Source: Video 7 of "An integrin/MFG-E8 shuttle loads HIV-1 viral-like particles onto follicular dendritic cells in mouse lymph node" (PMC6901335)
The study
The authors inject fluorescent HIV-1 viral-like particles or immune complexes into mice and image the inguinal lymph node, to study how antigen in lymph is handled by subcapsular sinus macrophages, follicular dendritic cells (FDCs) and B cells.

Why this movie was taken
To test pertussis toxin (PTx, 500 ng, an inhibitor of Gαi signalling) by intravital two-photon imaging. Green: FDCs (CD21/35 antibody). Blue: B cells transferred the previous day. Red: injected phycoerythrin immune complexes (ICPE); in PTx panels also Evans blue, co-injected to show the subcapsular sinus (SCS, labelled). Part 1: upper row, before PTx, starting 1.5 h after ICPE; lower row, same area, 1 h after PTx. Each panel is a 15 µm thick volume; numbers give depth from the sinus floor (upper 0-60 µm, lower 15-75 µm). Part 2: one enlarged panel from each condition, before left, after right; arrows were added by the authors. About 40 min per movie; the clock (h:min:s) restarts in part 2. Scale bars 50 µm.

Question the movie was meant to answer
Does PTx affect the movement of FDCs and B cells in the follicle, and the position of the FDC network relative to the subcapsular sinus, and if so how?

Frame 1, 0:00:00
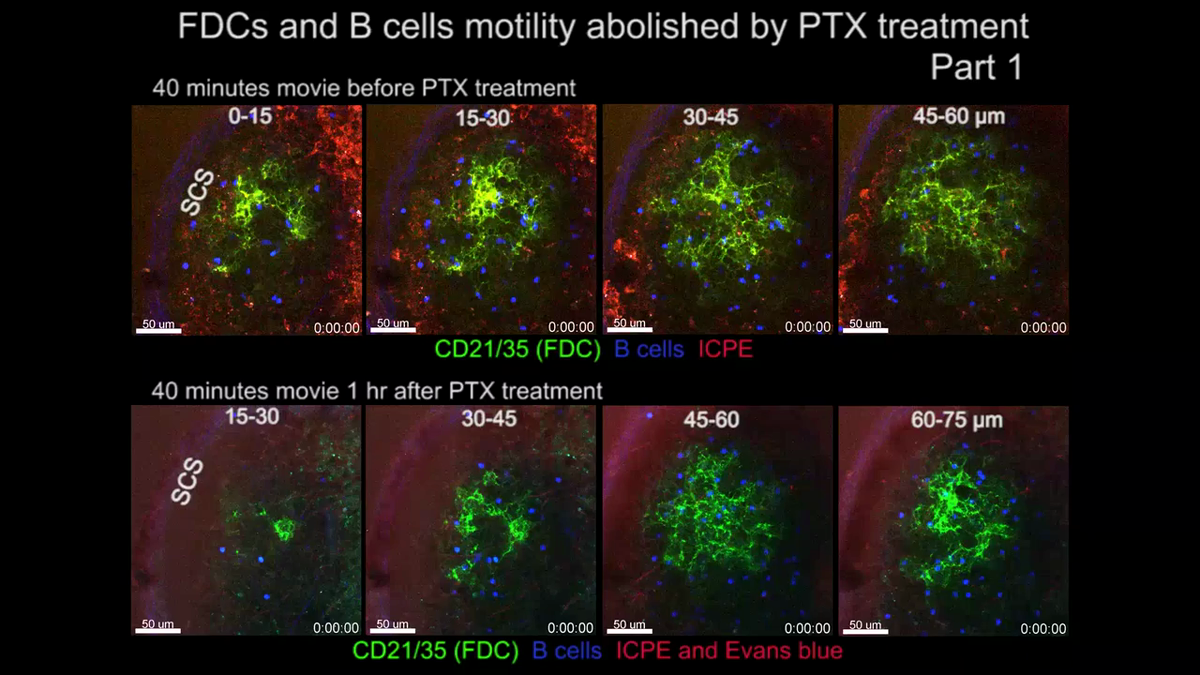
This is a B-cell follicle beneath the subcapsular sinus (SCS). In lymph nodes generally, sinus macrophages capture lymph-borne immune complexes and B cells carry them on complement receptors to FDCs, which hold them for long periods on CD21/35 and Fc receptors; FDCs are usually regarded as immobile (PMC3448061). B cells crawl through their network, guided largely by the FDC- and stroma-derived chemokine CXCL13 acting on CXCR5. That receptor signals through Gαi, which PTx uncouples by ADP-ribosylation, so the drug tests whether B-cell crawling, and any FDC movement, depends on this pathway.

Before PTx, FDC processes form a mesh that already reaches the 0-15 µm layer under the sinus floor and broadens with depth, with B cells scattered in and around it. ICPE is mostly concentrated at the follicle's margins, with only small deposits among the FDCs, suggesting that delivery is at an early stage.

One hour after PTx, the FDCs still form a branched network, but only a small cluster remains at 15-30 µm. The open arc at 30-45 µm resembles the earlier 0-15 and 15-30 µm layers about equally, so the network lies roughly 15-30 µm deeper on the authors' scale; tissue swelling or a shifted depth reference could contribute. The two deepest labels are probably interchanged, because 30-45 µm shares B cells and FDC branches with the panel labelled 60-75 µm, not 45-60 µm. Motility cannot be judged yet.

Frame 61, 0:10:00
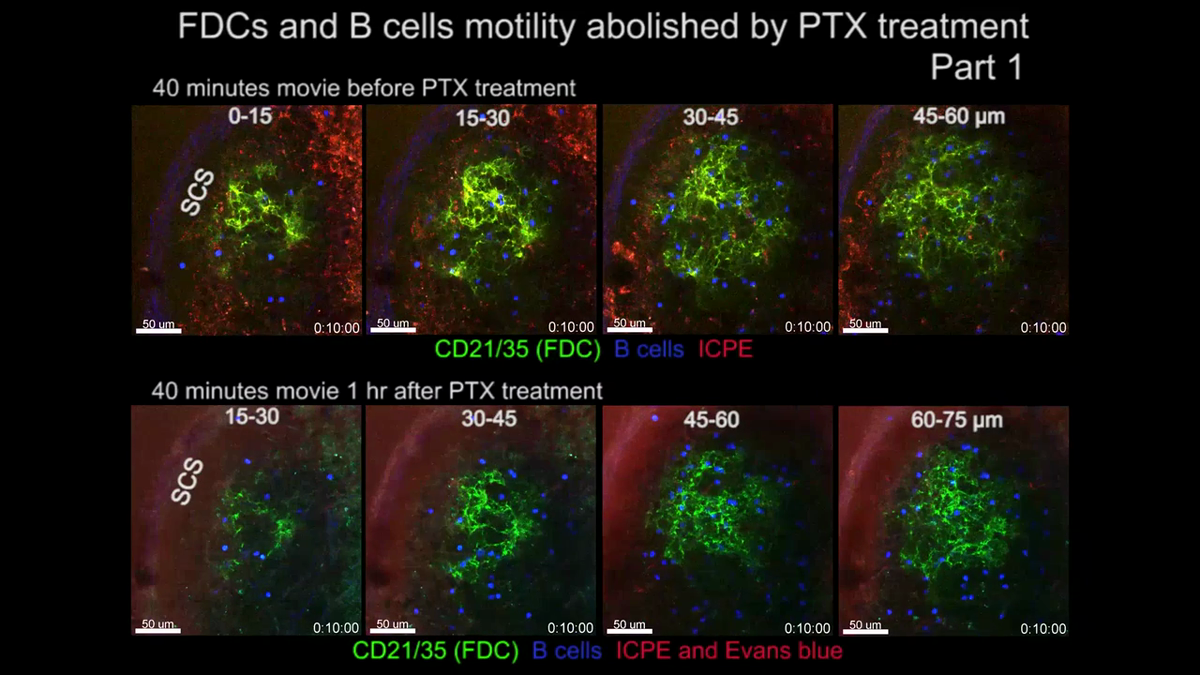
Before PTx, B cells are crawling through the follicle: their pattern in each layer is rearranged within minutes, with individual cells moving relative to nearby FDC processes and to each other. The FDC mesh changes too. The dense patch at 15-30 µm opens into rings and a lower lobe at 0-15 µm fades, which could reflect process remodelling, whole-network movement or a small focus shift.

After PTx, many B cells stay beside the same neighbours, including the cells below the FDCs at 15-30 µm and the row at 30-45 µm, moving only slightly and together. This fits loss of Gαi-dependent chemokine-driven crawling. FDC branches rise gradually into the 15-30 µm layer, forming an arc like the one first seen at 30-45 µm, and new B cells appear alongside them. That shared shift suggests passive tissue or focus drift rather than active FDC migration. The initial depth offset was therefore not stable, so displacement by PTx is less certain than I suggested.

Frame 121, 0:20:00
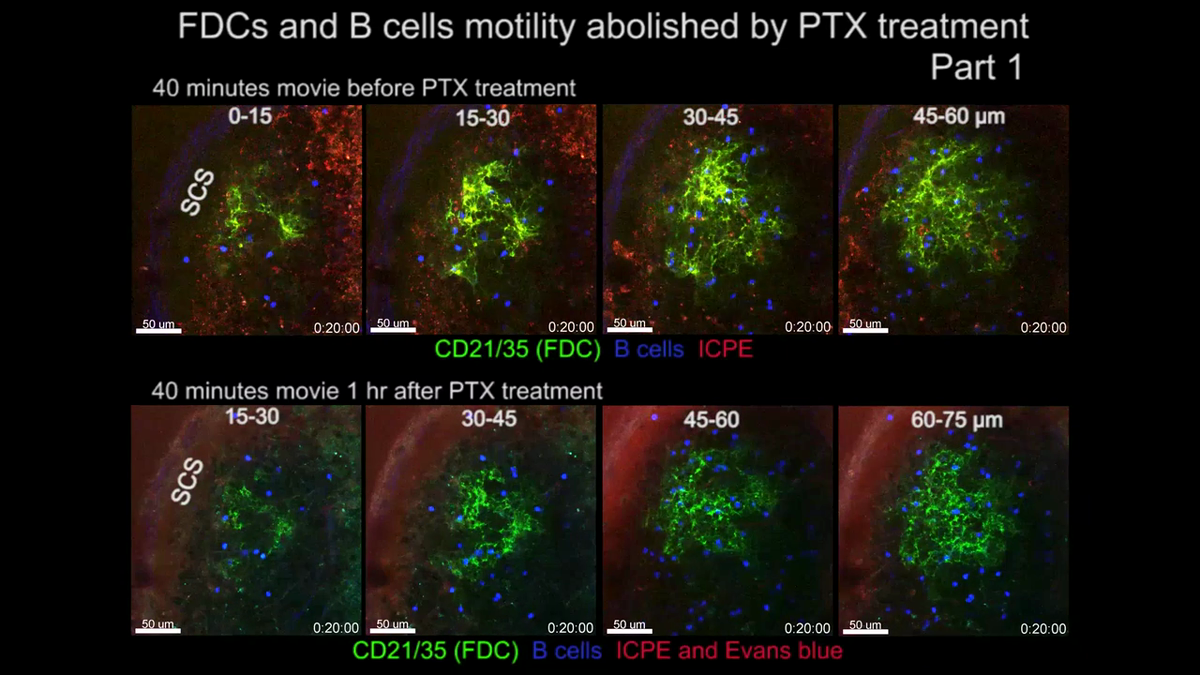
Before PTx, the FDC network continues to appear deeper. Its mesh at 0-15 µm thins to a strand and a patch joined by a fine bridge, 15-30 µm takes on the open outline that 0-15 µm had earlier, and the densest mesh builds up at 30-45 µm. ICPE deposits in these middle layers have shifted by about the same amount since the start, roughly 5 µm, so FDCs, antigen-bearing cells and tissue are probably moving together, or the focus is. The bulky ICPE deposit at the follicle margin stays at 30-45 µm, but a shift smaller than one layer would leave it there. On top of this, FDC processes reshape locally by about 2 µm every few minutes, which the FDCs themselves or lymphocytes pushing past could cause. B cells continue to rearrange among them, although shallow ones move little.

After PTx, B cells hold nearly the same positions, including the pair beside the FDC arc at 15-30 µm, so the arrest is sustained. The arc persists and FDC processes reshape locally by less than 1 µm over the same few minutes, so FDCs are also quieter. The panel labelled 60-75 µm fills with the broad mesh first seen in the one labelled 45-60 µm, whose own mesh shrinks and opens. B cells follow the same shift there, so passive tissue or depth drift is likelier than FDC migration.

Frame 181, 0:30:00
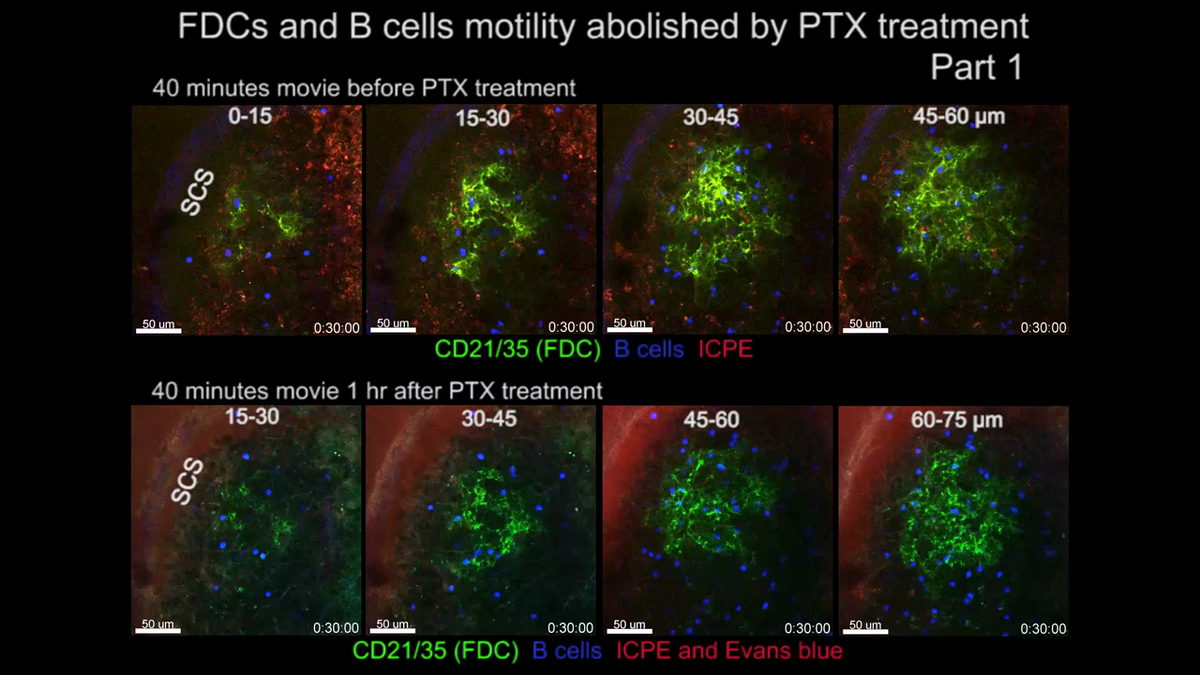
Before PTx, the FDC network appears slightly deeper again in the middle layers. At 0-15 µm the strand dims and its bridge to the neighbouring patch disappears. The mesh at 15-30 µm thins around its open centre, while 30-45 µm gains a looped lower lobe like the one above it. Both the FDC branches and the ICPE deposits at 30-45 µm now best match what was first seen at 15-30 µm, a common shift of about 10 µm. The FDCs are therefore probably moving with the tissue, or with the focus, rather than withdrawing from the sinus on their own. Several nearly stationary B cells remain in the 0-15 µm layer as the FDCs fade there, so a small movement relative to neighbouring cells stays possible. Deeper B cells keep crawling, changing places around the mesh within minutes.

After PTx, B cells stay beside the same neighbours, including the pair below the fading arc at 15-30 µm, and deeper FDC branches keep their pattern. This supports sustained Gαi-dependent arrest of B cells. FDCs are steadier too: their processes shift locally by about 0.6-0.7 µm every few minutes, against 1.1-1.6 µm before treatment. Whether they need Gαi themselves or are normally jostled by crawling lymphocytes remains open. FDC label dims in every PTx layer while B cells stay visible, so part of the arc's fading is probably signal loss.

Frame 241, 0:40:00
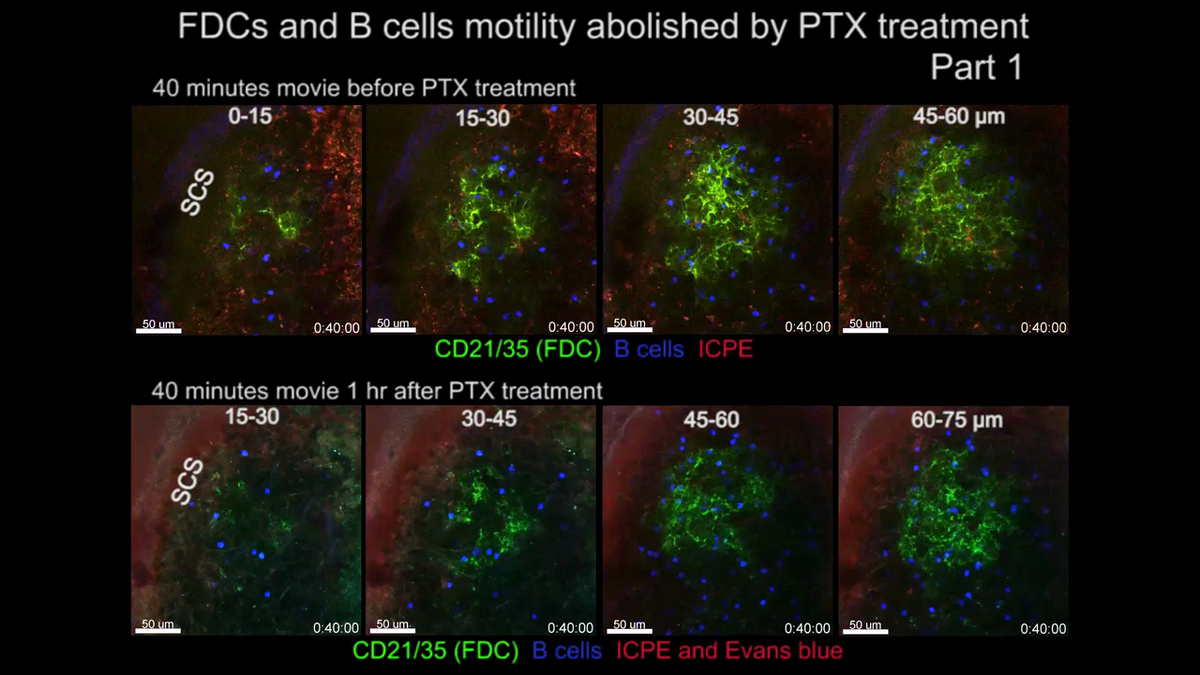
Before PTx, the FDC network continues to change without going deeper. The bridge between the strand and patch at 0-15 µm returns, the patch gains looped processes, and the mesh at 15-30 µm keeps its open centre. B cells keep crawling, with new cells entering the shallow layer and others changing places around the deeper mesh. Over the recording they move faster with depth, typically about 3 µm in 3 min near the sinus floor and 4-5 µm at 45-60 µm.

After PTx, B cells remain beside the same neighbours, including the pair beneath the FDCs at 15-30 µm, and typically move only about 1 µm in 3 min. Their arrest thus lasts the whole recording. FDC label fades in all layers, much as in most untreated layers, but the deeper branches keep their arrangement, so signal loss is likelier than active migration. B cells lacking the Gαi2 and Gαi3 genes also show little or no motility in lymph nodes (PMC3747273), which fits Gαi loss as the cause. Quieter FDCs could result directly or from losing the jostling of crawling cells.

With the whole baseline now seen, each PTx layer at its start matches the final baseline layer about 15 µm shallower. The curved fibrous band along the SCS is offset by the same step. The follicle and its sinus border therefore both lie deeper on the authors' scale, which leaves open whether the FDC network itself moved away from the SCS.

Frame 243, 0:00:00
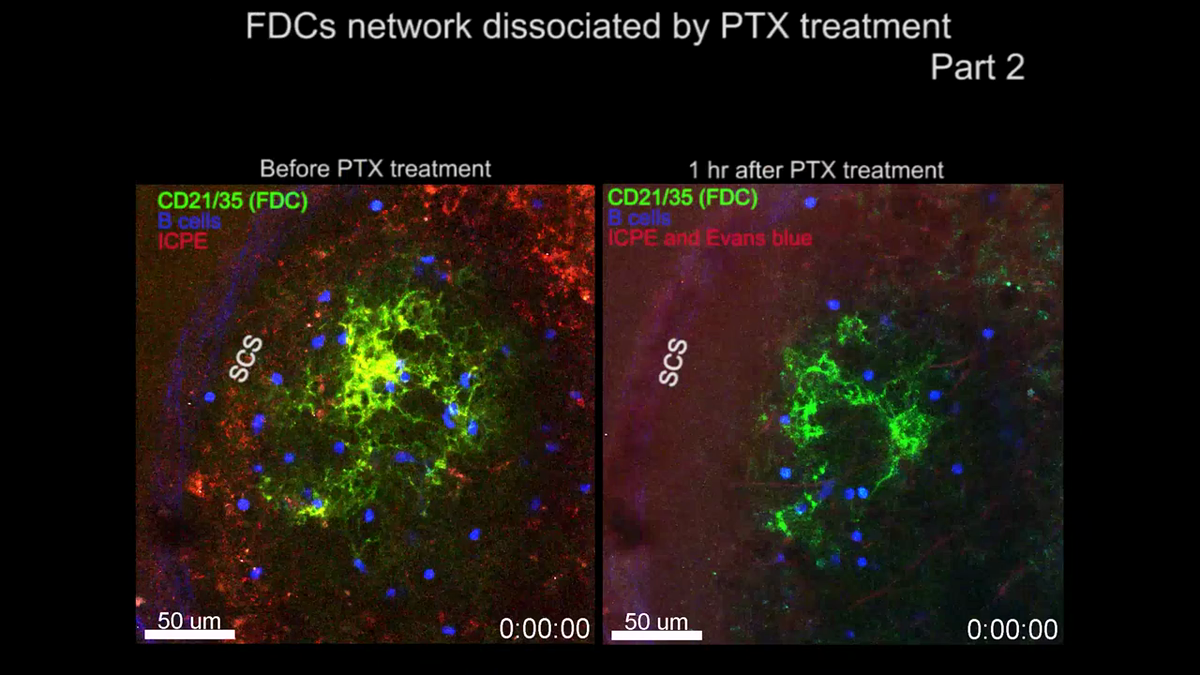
The recording returns to its start here, so this is a comparison of two states of the follicle rather than an event that followed the last note. Before PTx, FDCs form a broad mesh with a dense core, and B cells lie within and around it, some of them elongated as crawling lymphocytes often are. After PTx, the FDCs form an open arc of patches joined by thin processes, with a lower cluster nearly separate and rounder-looking B cells mostly beside them.

This could mean that Gαi blockade loosens contacts between FDCs, directly or because B cells stop crawling and supplying support signals. Sparseness alone does not show dissociation, though: the two panels are the 15-30 µm layer before and the 30-45 µm layer after PTx, and the untreated 15-30 µm network already had this open arc and lower cluster by the end of its 40 minutes. Most of the contrast seen here therefore arose before the drug was given. The sinus-facing edge of the mesh and the band along the SCS are both displaced by about the same distance, roughly 10 µm, in the plane of the image, so no sideways retreat of the FDCs from the SCS is evident.

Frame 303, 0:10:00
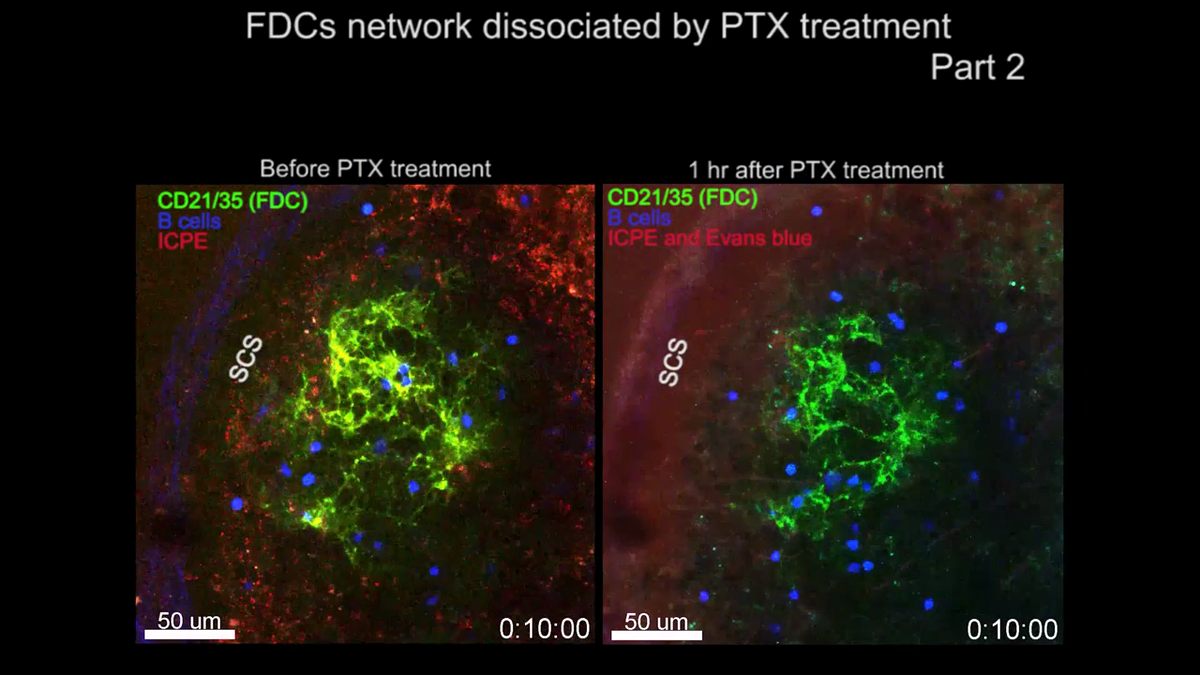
Before PTx, B cells keep crawling, but not uniformly. Many around the mesh change neighbours within minutes, while two or three in its dense core and one on the lower FDC patch stay nearly in place. The lingering cells may be held by adhesion or be handling antigen on FDC processes, though this movie shows only proximity. The FDC core opens into clearer loops, consistent with process remodelling or a small change in the plane sampled.

After PTx, resident B cells keep their arrangement, including the close pair above the lower cluster, and shift only slightly together. FDC processes gradually fill in the open arc, and the lower cluster joins the rest of the mesh. Several B cells appear around it at the same time, although the residents barely move, so slow depth drift is the likeliest explanation. My suggestion of loosened FDC contacts is therefore weakened: the apparent gap was at least partly a matter of level. The B-cell arrest remains the firmer PTx effect.

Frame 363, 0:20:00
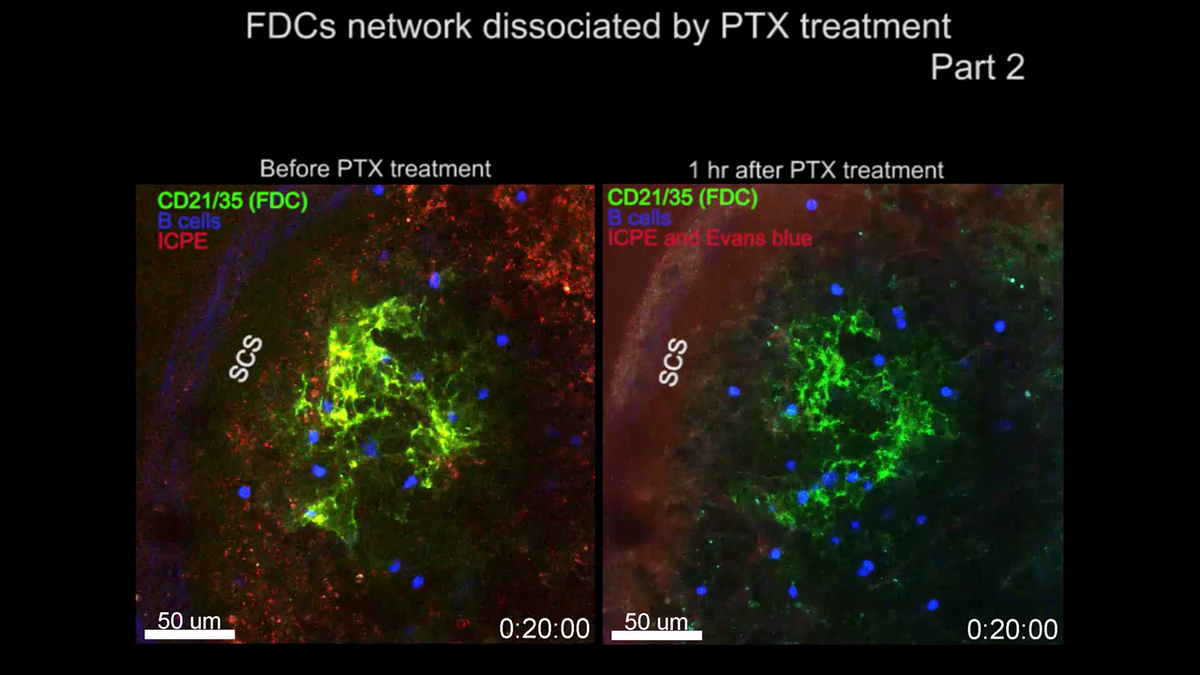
Before PTx, B cells are still turning over within the FDC core: the small group lingering there breaks up within about five minutes, one cell stays several minutes longer, and others arrive below the mesh. Those stops were therefore temporary, consistent with brief antigen sampling or adhesion, though contact itself is not resolved. Several B cells on the sinus-facing side and one on the lower FDC patch barely move, so low motility is not unique to PTx. The FDC core keeps its main branches while its upper gap widens and the processes linking it to the lower patch fade, leaving that patch nearly separate.

After PTx, most B cells keep their neighbours and shift slightly together, sustaining the arrest, with a few appearing or vanishing at the edges. The FDC strand crossing the open centre fades, but the outer arc persists. Since the untreated FDCs have now also developed a gap and a near-detached patch, this pattern alone cannot establish dissociation by PTx; process remodelling or small depth shifts could produce it in either condition.

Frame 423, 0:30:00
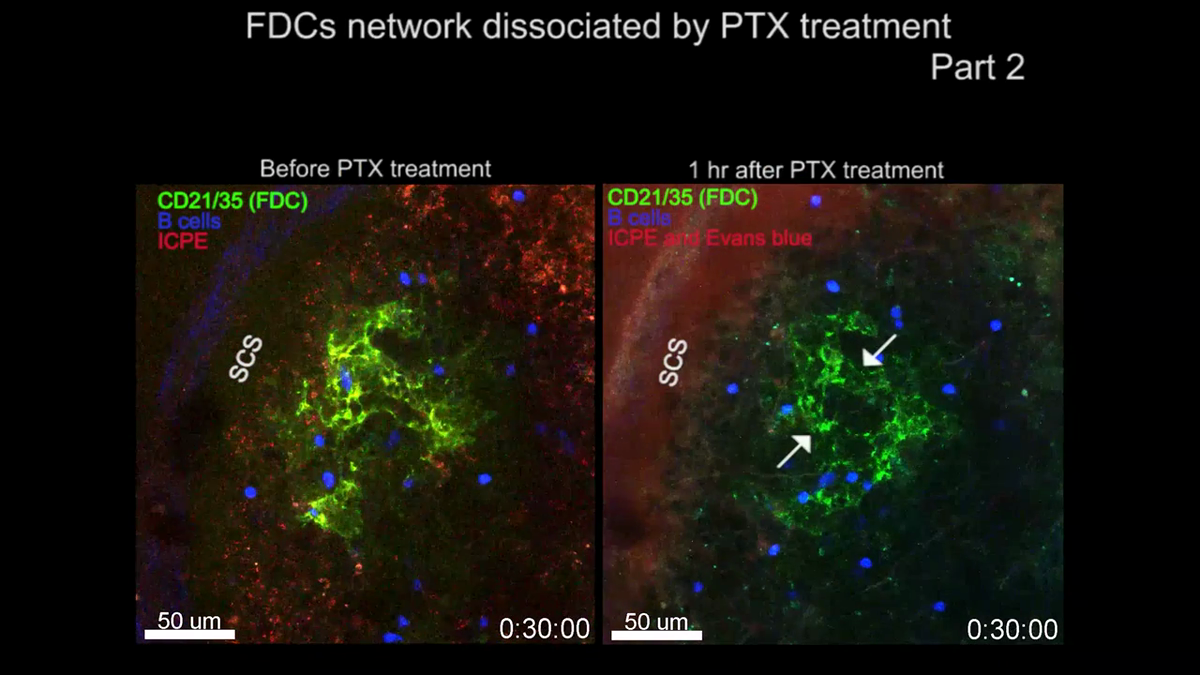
Before PTx, B cells keep moving in and out of the FDC core. One appears in the dense mesh within a few minutes, then lingers there for at least five and elongates along the branches, another temporary stop of the kind that could allow antigen sampling or reflect adhesion. A second moves roughly 20 µm toward the mesh from its deeper side, slowing as it nears, while the pair below is replaced. Several sinus-facing cells and the one on the lower FDC patch still barely move. The FDC core keeps its main branches and gap, so remodelling is slower here than B-cell traffic.

After PTx, most B cells hold their places, including those along the lower cluster. The FDCs become sparser and patchier around the open centre, where the authors' arrows point: the brighter branches separate into several pieces, whereas the untreated network dims as well yet stays mostly one piece. That difference fits loosened contacts between FDC processes. The outer ring keeps its arrangement, and several small B cells below it fade, so a slight depth shift or signal loss could still open some of these gaps. No retreat from the SCS is evident.

